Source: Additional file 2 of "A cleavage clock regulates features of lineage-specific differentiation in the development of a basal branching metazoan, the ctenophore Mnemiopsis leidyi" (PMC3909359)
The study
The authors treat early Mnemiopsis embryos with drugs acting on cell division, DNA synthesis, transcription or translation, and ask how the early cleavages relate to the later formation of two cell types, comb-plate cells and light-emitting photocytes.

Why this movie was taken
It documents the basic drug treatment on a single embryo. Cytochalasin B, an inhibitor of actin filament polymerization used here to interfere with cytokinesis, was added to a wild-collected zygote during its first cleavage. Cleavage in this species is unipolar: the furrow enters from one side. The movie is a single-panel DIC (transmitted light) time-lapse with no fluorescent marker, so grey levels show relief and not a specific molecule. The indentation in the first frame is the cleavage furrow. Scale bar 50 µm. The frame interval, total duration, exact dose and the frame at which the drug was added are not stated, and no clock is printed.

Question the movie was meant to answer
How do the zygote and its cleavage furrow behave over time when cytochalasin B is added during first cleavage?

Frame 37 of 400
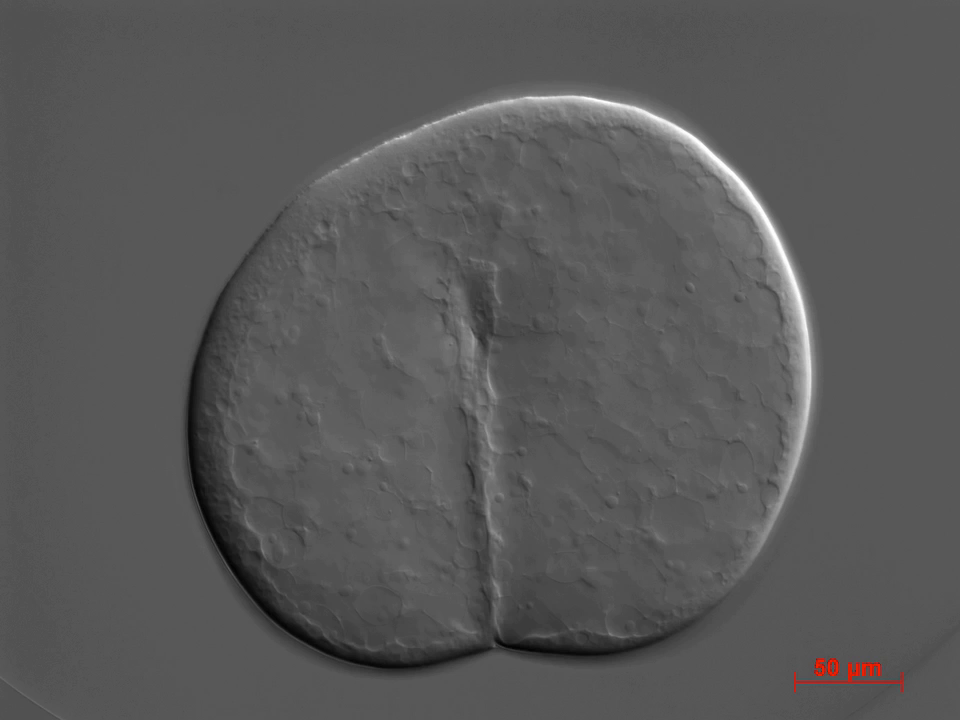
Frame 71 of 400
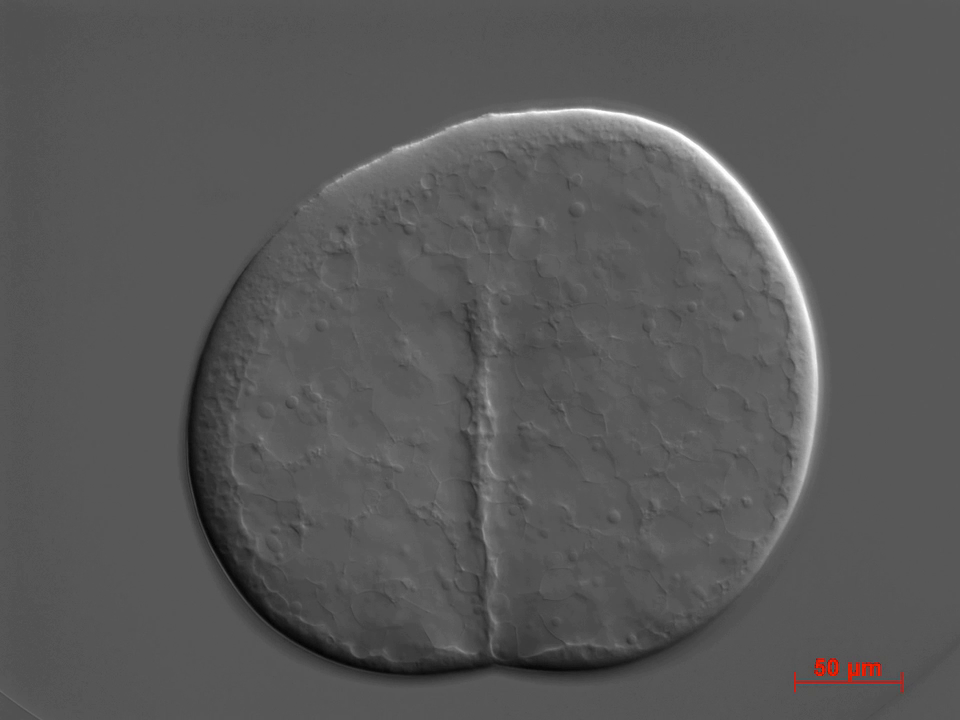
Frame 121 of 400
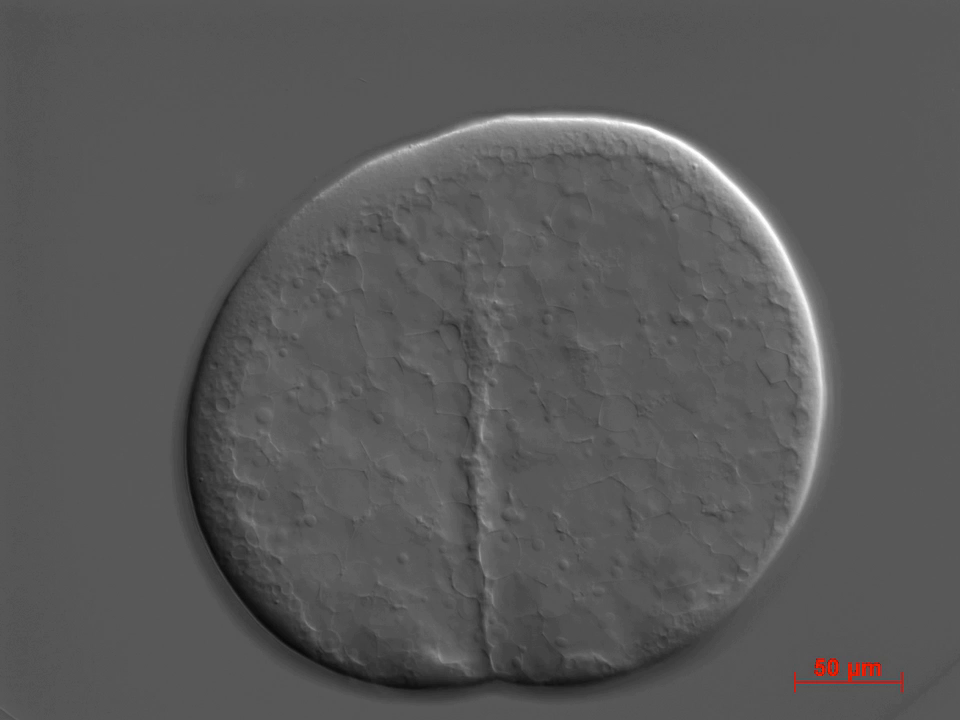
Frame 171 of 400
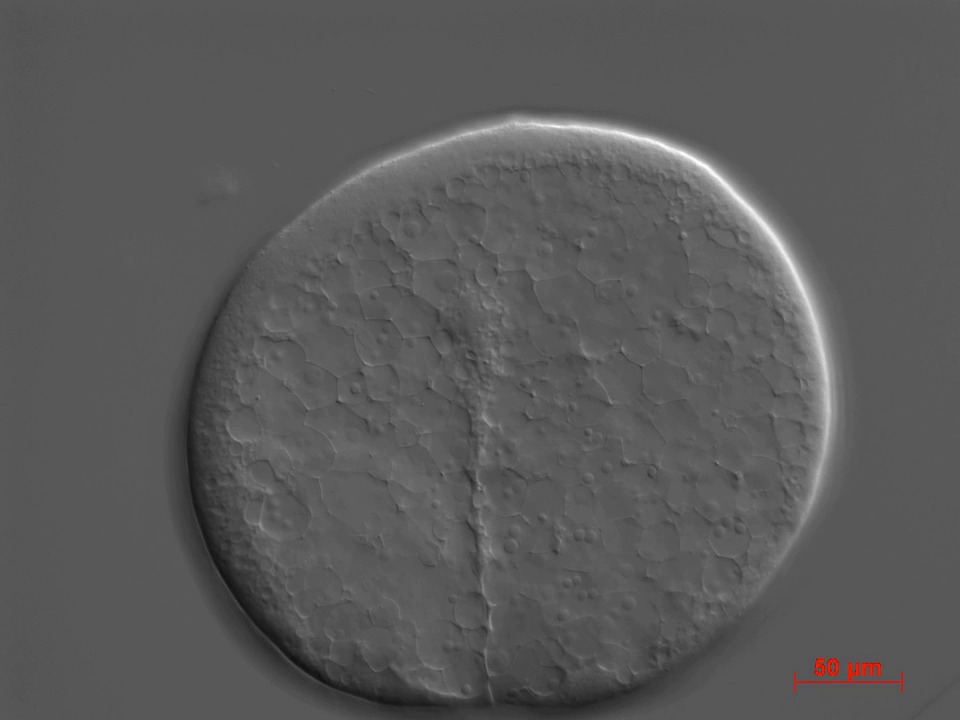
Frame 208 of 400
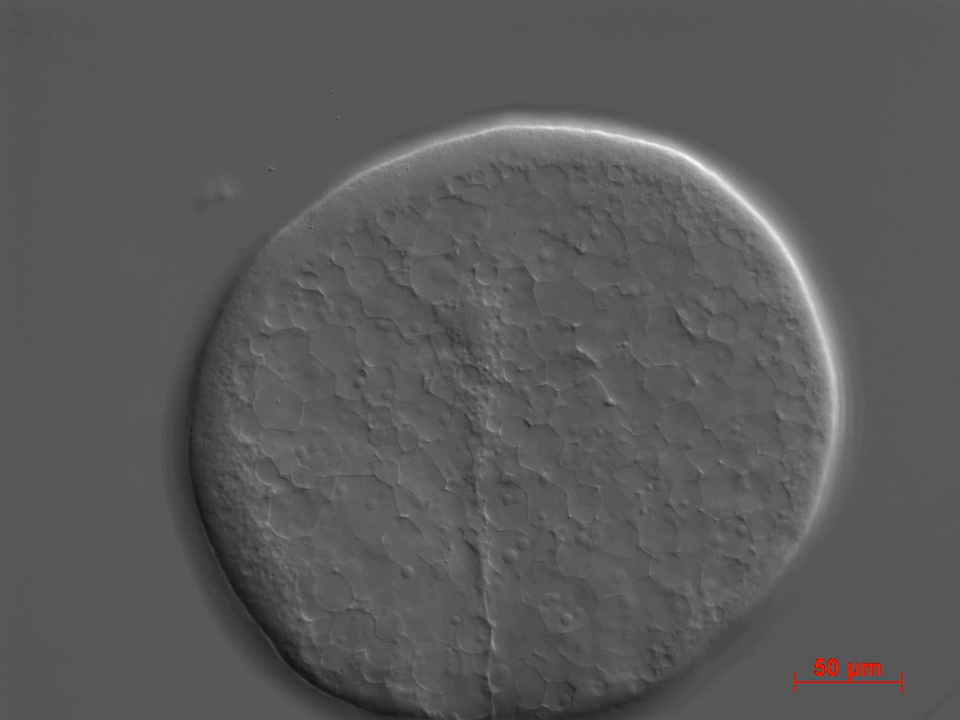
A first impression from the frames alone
The failed furrow withdraws as a closed double wall, without peeling open. Seen: the seam slid about 12 µm toward the outer surface in each of frames 37-71, 71-121 and 121-171, clearly more than the yolk beside it. The two walls stayed pressed together and the outer notch flattened. Established: furrow regression is often pictured as a reopening cleft, and ctenophores are reported to lack parts of the usual cell-cell adhesion complexes. Inference: something other than fresh actin holds the walls together, such as an extracellular coat, incomplete abscission or pressure from the rounding lobes, while the surface takes up the sheet from its outer end.

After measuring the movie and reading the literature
Blocked cleavage furrow retreats while its walls stay closed
In one drug-treated comb-jelly egg, the two walls of a half-made division furrow stayed together in the imaged plane while the line between them moved outward, mostly because the egg's own edge bulged out with it and only slightly because wall was lost at the surface.

What cannot be tested comes first: this is one embryo in one DIC plane, without membrane label, clock or solvent control. Cause, out-of-plane opening and membrane fate are therefore untested.

A ctenophore egg divides by a furrow cutting in from one side; cytochalasin B stops it part-way. The first reader proposed that the failed furrow withdraws as a closed double wall, taken up by the surface at its outer end and held shut by something other than fresh actin.

The motion is real. The outer part of the seam moves outward about 12 µm by frame 71, 24 by 121 and 38 by 171. Flanking yolk lags, with a smooth fall-off. The walls do not open in the imaged plane: separation across the seam falls from 5.9-8.6 to 3.6-4.5 µm in 3 of 3 row bands, against 14-20 µm in the open furrow of frame 1.

The account of that motion needs correcting. The notch travels about 29 µm itself and the egg's centre drifts about 14 µm the same way. The inner end lags, so tracked seam lengthens instead of withdrawing along its whole length. The visible line fades from its inner end into a granular patch, later leaving fragments near the rim.

One result favours the first reader. Points on the outer seam gain 5-8 µm on the egg's edge; most well-tracked off-seam points do not. Some wall is thus shortened or lost in the outermost stretch. At 3-5% of seam length it is a minor part, and folding or tracking against a blurred rim could also give it.

Closed walls need no special cause at this stage. They already touch by frames 24-31, as in the untreated embryo. The egg is broader after the cut, which may press them together. The paper says arrested blastomeres adhere tightly for hours, and Figure 4A shows a closed interface. Newer work reports cadherin-catenin interactions in this species, which weakens the adhesion puzzle.

My best explanation, about 65% likely, is rounding-up: once furrow tension fails, the notch springs out and carries a closed seam. That is inferred from the movement alone. Inner wall loss is possible, but rim sharpness falls steadily, so focus may explain part of the fading.

The paper reports regression and adhesion, not this geometry. Eight searches found no closer case, but the classical ctenophore literature is largely outside this archive.

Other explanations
1. Surface takes up the double wall from its outer end (first reader). As the main route, about 0.1; as a minor part, about 0.5. For: the 5-8 µm excess, with little or none in most off-seam tracks. Against: it is 3-5% of seam length while the notch moved about 29 µm; folding or compression of the outer stretch, or a patch pinned to the rim, would look the same.
2. Wall lost or vesiculated from the inner end. About 0.25, compatible with the best explanation. For: the tip becomes a granular patch, fragments remain near the rim. Against: focus shift; granules need not be membrane.
3. Compression, spreading and drift as contributors. About 0.4. For: area jump and drift. Against: drift alone cannot give the lateral fall-off.
4. Walls separate above or below the plane. About 0.25, untested.
5. Special actin-independent adhesion or coat. Untested; pressure or slow relaxation may suffice.

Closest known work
Nearest: PMC3909359 (opened), the same embryo: reports regression and tight adhesion under cytochalasin. Left as new: the seam and notch measurements and the closed in-plane geometry.
PMC5484709 (opened by keyword): human parthenotes whose furrow appears and then recovers into one cell; same outcome, no drug, closed walls not described in passages seen.
PMC7290713 (opened by keyword): mouse 2-cell embryos in cytochalasin B; cites loss of adhesion after long treatment, opposite in sign.
PMC7441587 (opened by keyword): argues ctenophores lack a full set of adhesion proteins.
PMC13245172 (opened by keyword): cadherin-catenin interactions in Mnemiopsis, citing beta-catenin at cell contacts. PMC12412431 (opened by keyword): beta-catenin localization there. They weaken the adhesion puzzle; no furrow regression in passages returned.
PMC7349700 (abstract opening only): unilateral furrows in Dictyostelium, ingression.

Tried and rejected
Duplicate frames: none. Pure drift: rejected by the lateral fall-off. Half-width as gap measure: erratic, 6-39 px; replaced by bright-dark separation with frame 1 as known-open control, although frames 16 and 31 gave mixed values. Automatic notch edge failed in frames 96, 146, 160 and 171; threshold edge used, and its inner version rejected as inconsistent. Off-seam columns used as control for the seam-to-edge excess; many off-seam tracks had large round-trip errors (up to 32 px) and were not relied on. S1's gaps at 117-129 are a visual control only.

